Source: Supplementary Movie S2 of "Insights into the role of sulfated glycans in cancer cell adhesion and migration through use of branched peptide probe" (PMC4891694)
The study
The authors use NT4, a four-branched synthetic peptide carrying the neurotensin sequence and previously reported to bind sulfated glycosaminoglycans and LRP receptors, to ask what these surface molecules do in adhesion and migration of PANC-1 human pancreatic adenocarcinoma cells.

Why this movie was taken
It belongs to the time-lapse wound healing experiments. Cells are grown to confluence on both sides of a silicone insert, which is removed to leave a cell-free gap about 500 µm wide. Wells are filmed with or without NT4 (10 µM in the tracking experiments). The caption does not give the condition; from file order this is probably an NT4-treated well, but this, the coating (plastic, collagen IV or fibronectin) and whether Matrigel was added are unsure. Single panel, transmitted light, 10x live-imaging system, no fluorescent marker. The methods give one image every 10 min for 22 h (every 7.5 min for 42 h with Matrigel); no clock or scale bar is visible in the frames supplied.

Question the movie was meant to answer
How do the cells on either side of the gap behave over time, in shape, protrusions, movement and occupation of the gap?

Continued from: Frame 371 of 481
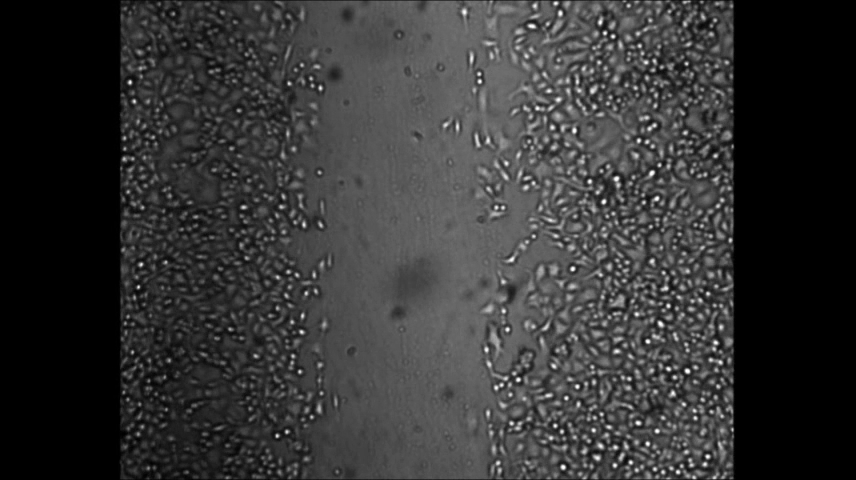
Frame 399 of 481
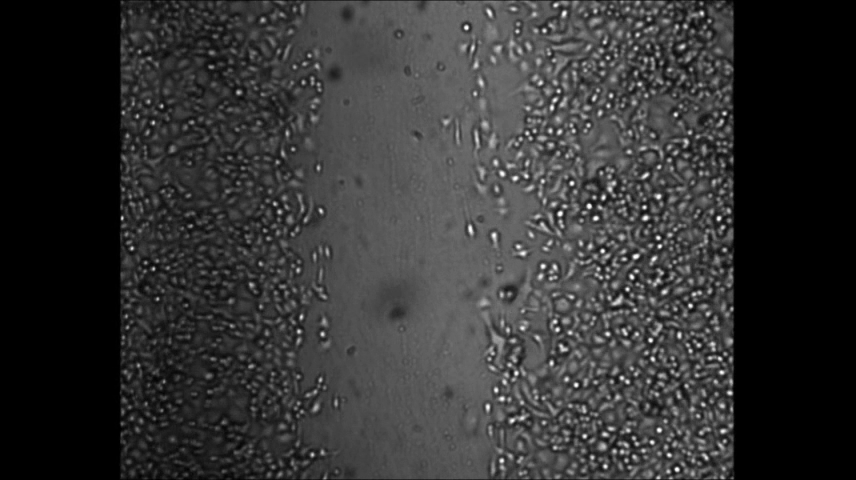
Cells recolonising the bay now appear to multiply there. Near its upper edge, two neighbouring broad, flat cells are replaced by four bright, round bodies in a tight group. A fifth then appears among them, and the lower members start to dim and lose their compact outline while the upper ones stay bright. Two nearly simultaneous divisions followed by uneven respreading fit this best, though cleavage is not resolved and gathering of rounded neighbours remains possible. The chain beside them shortens and breaks into separate compact and star-shaped cells, so its contacts gave no lasting guidance.

Just above, a bright, rounded cell next to the earlier round pair moves out to the margin, elongates and then turns down along the gap, trailing a long, thin tail. Its front outruns rear release, and its persistence again points sideways. The pair itself spreads, as daughters would. Inside the gap, one presumed daughter stays broad and angular while the other becomes a long spindle parallel to the margin.

On the opposite side, elongated cells still line the edge, with one slender process crossing it near the bottom. Division and motility continue, but the gap stays wide.

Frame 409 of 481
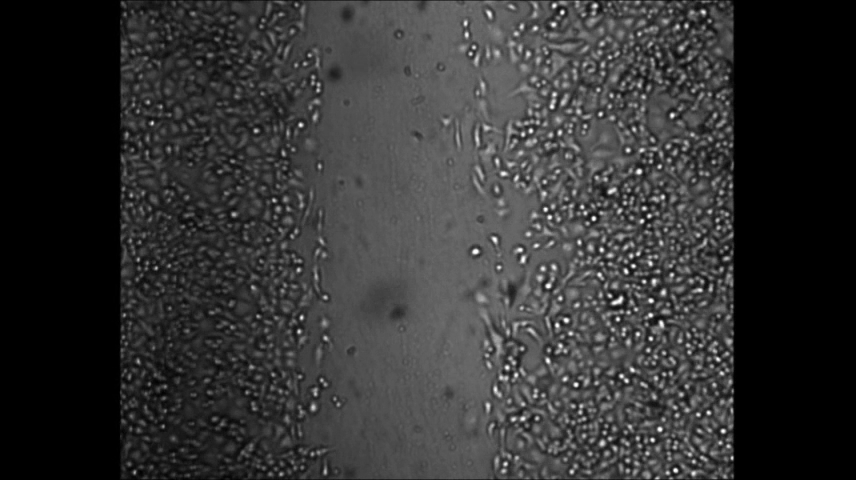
Migration along the gap again gives way to rounding. On the better-lit side, the cell that trailed a long tail moves only slightly farther along the edge, then becomes a large, bright sphere with no visible tail. Its rear has let go or been pulled in, either for mitosis or through general loss of grip. Near the top, a round cell and an elongated one below it are each replaced by two adjoining bodies, which suggests division, though cleavage is not resolved.

Around the bay, spindle and star-shaped cells turn compact. In the tight group, three members stay bright and round while the others remain small and dim, and another bright round body appears beside them, so recovery of grip there is slow and uneven. Just above, cells do the reverse: an angular cell spreads, and a process extends from it toward the strand across bare ground.

On the opposite side, short cells give way to long spindles nearly end to end along the margin. Grip and contractility clearly persist, but polarity still follows the edge, perhaps through contact guidance, and the gap stays wide.

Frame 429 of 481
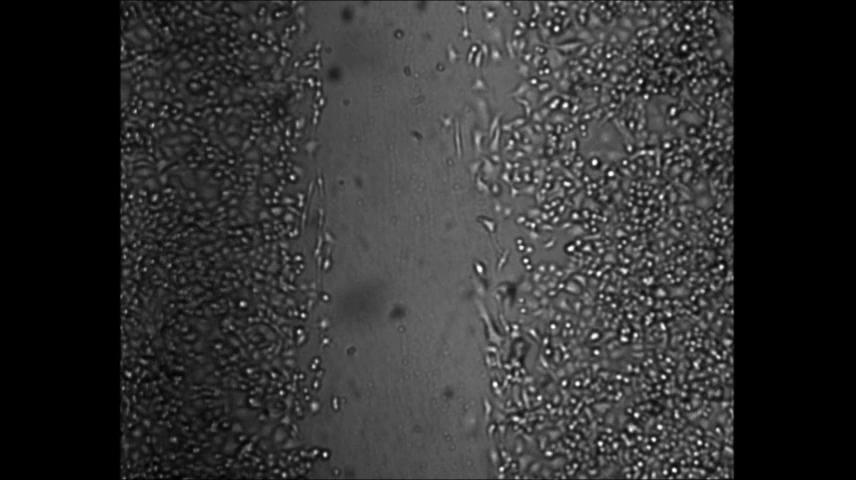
Several rounded cells now regain grip, and one was not dividing when it rounded. The large bright sphere at the mouth of the bay lengthens into a single tapered cell, then shifts slightly farther along the gap. With no second cell beside it, temporary loss of grip explains its rounding better than the mitosis I allowed for. Near the top of this front, the round pairs give way to elongated, angular cells, one slightly ahead of the margin, as expected if daughters respread. Just above the former sphere, a cell spreads a broad front and trails a thin tail, so polarised traction resumes, still largely along the edge.

On the opposite side, the round pair ahead of the lower margin becomes two short, parallel cells, while the process near the bottom is withdrawn and bright, compact cells remain there. Some of the end-to-end spindles also shorten.

Deeper in the bay, cells stay compact and bare ground persists. Adhesion recovers cell by cell, without the shared direction needed to narrow the gap.

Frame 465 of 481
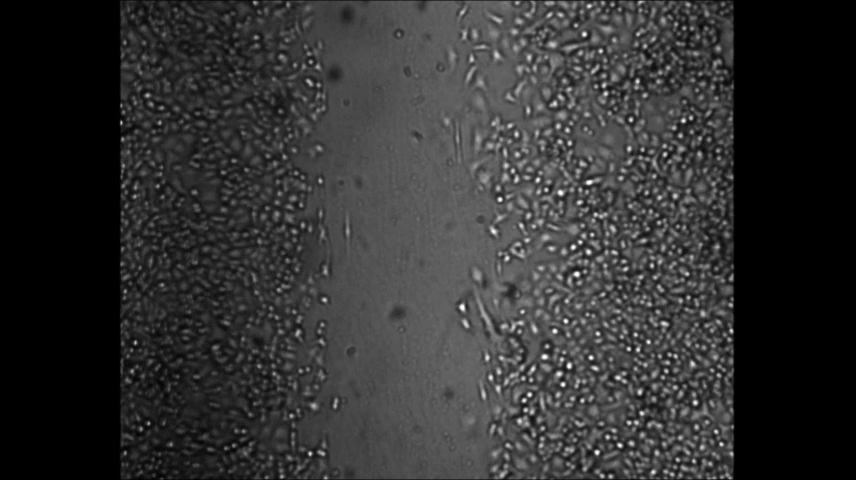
Individual cells now step out into the gap from both sides, but they soon turn along it. On the opposite side, a small angular cell leaves the margin midway down. It moves clear of its neighbours, then draws into a long spindle parallel to the edge. Since it turns on open substrate with no cell touching it, cell-cell contact is not needed; substrate texture or traces of the insert could guide it. Just above, a star-shaped cell becomes a bright round pair and then dims, probably division, while long spindles along this margin shorten.

At the mouth of the bay, the tapered cell rounds, moves outward, elongates and runs down along the gap. A second cell steps off the margin below and moves up toward it, so the two come to lie side by side. They are most likely neighbours meeting, not daughters, since the second cell stood apart before the first arrived. The tailed cell above pulls back to the margin.

Within the bay, the round group disperses and flat, angular cells occupy more of the bare ground. Renewed adhesion thus fills internal space while the gap stays wide.

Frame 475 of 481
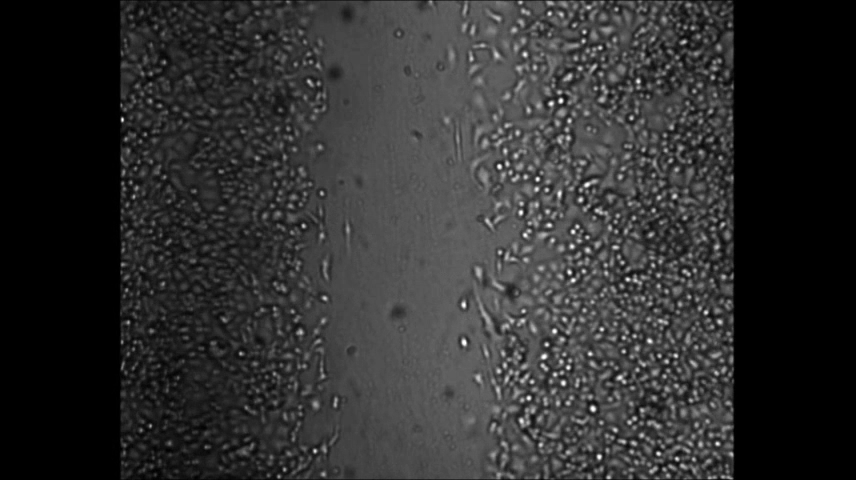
The two cells at the mouth of the bay part again along the gap, each becoming bright and compact. The lower one moves back down by about two cell diameters while the upper one hardly shifts. As they probably met as neighbours, this looks like a brief encounter between separately moving cells, which fits weak cohesion; the displacement again runs sideways. Beside them, the long, broad spindle stays put, so firm grip and loosened grip coexist within a few cell lengths.

Across the gap, the isolated spindle holds its place and orientation, probably well attached but not travelling. Along the lower margin, cells elongate, and near the bottom one curves a long process up and slightly outward, showing fresh protrusion.

In the bay, a ring-like cluster opens into elongated cells, while farther back more cells turn round and refractile and broad, flat cells persist around the bare patches. Some rounding may be mitotic, but general loosening is equally possible. Adhesion keeps turning over. The central gap is still clearly open at a little over half its starting width.

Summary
PANC-1 cells advance by coupling actin-driven protrusion, matrix grip, contraction and rear release. Here those steps keep cycling, but the cells share little direction. Times are frame numbers, because the run length (22 or 42 h) is unsure; the movie contains only about 46 distinct images, so steps are coarse.

At frame 1, two incompletely confluent populations face an open gap, which does not narrow until after frame 55. By frame 121, individual cells lie ahead of both margins. Between frames 137 and 201 a bay opens in the better-lit front, and by 257 forward cells form a strand along the gap. From frame 283 these separate, travel mostly sideways and often round up, some probably dividing. By frames 347-371, cells respread and begin refilling the bay. Late on (frames 465-475), outlying cells again lie along the gap.

The gap nevertheless loses somewhat under half its width, about nine tenths of that by frame 371, and then nearly stalls. The better-lit margin moves in more than the opposite one. Bare patches behind both fronts largely fill, so growth probably contributed.

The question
The movie answers this partly. Cells on both sides switch between compact, spindle, angular and flat shapes, extend and withdraw protrusions, and move as individuals or brief chains rather than as a cohesive sheet. In other work, PANC-1 cells lower E- and N-cadherin at the wound front (PMC11750806), which fits. Occupation is gradual, uneven and incomplete, with setbacks such as the bay (137-257) and its partial refilling (347-475). Even a persistent traveller on the opposite side ran up the edge, paused, then reversed (201-309), so little of its movement added up.

Companion Movie S1, in the same format, starts with the same gap width but is almost closed by its end, with many cells scattered through the gap. Neither movie's condition is labelled. If S1 is untreated and this well received NT4, the difference fits published work in which NT4 slowed PANC-1 gap closure, shortened both net and total paths, and inhibited adhesion to collagen and uncoated wells without affecting viability at 24 h (PMC11750806). One pair of wells cannot prove it, and adhesion molecules and actin are unlabelled.

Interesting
1. Front cells align along the gap, even when isolated (frames 257, 465-475): in the last third, about 70% of elongated edge cells lie within 30 degrees of the gap axis, where chance gives a third. Faint streaks in the gap run nearly the same way, so substrate texture or insert residue might guide them. But S1 has similar streaks and some front alignment, yet closes, so guidance alone does not explain the slow closure here. I am confident of the alignment, not of its cause. Test: compare gaps made without contact, and patterned matrix at different angles, with and without NT4.

2. Single cells round up in place and are replaced by pairs or small groups, some of which respread, both at the fronts and in open gap (137-169, 231-283, 309-371). Proliferation may populate the margins, so gap width alone would not measure migration. I am moderately sure, since cleavage is not resolved. Test: label nuclei, track divisions, and repeat with a proliferation block.

3. Rounding can reverse without division, as in the sphere that became one tapered cell (409-429), while broad, flat cells persist nearby. Cells may differ in, or switch between, strong and weak grip. I am fairly sure of the reversal, unsure of the mechanism. Test: image paxillin and actin with a cell-cycle reporter, with and without NT4 or heparan sulfate removal.

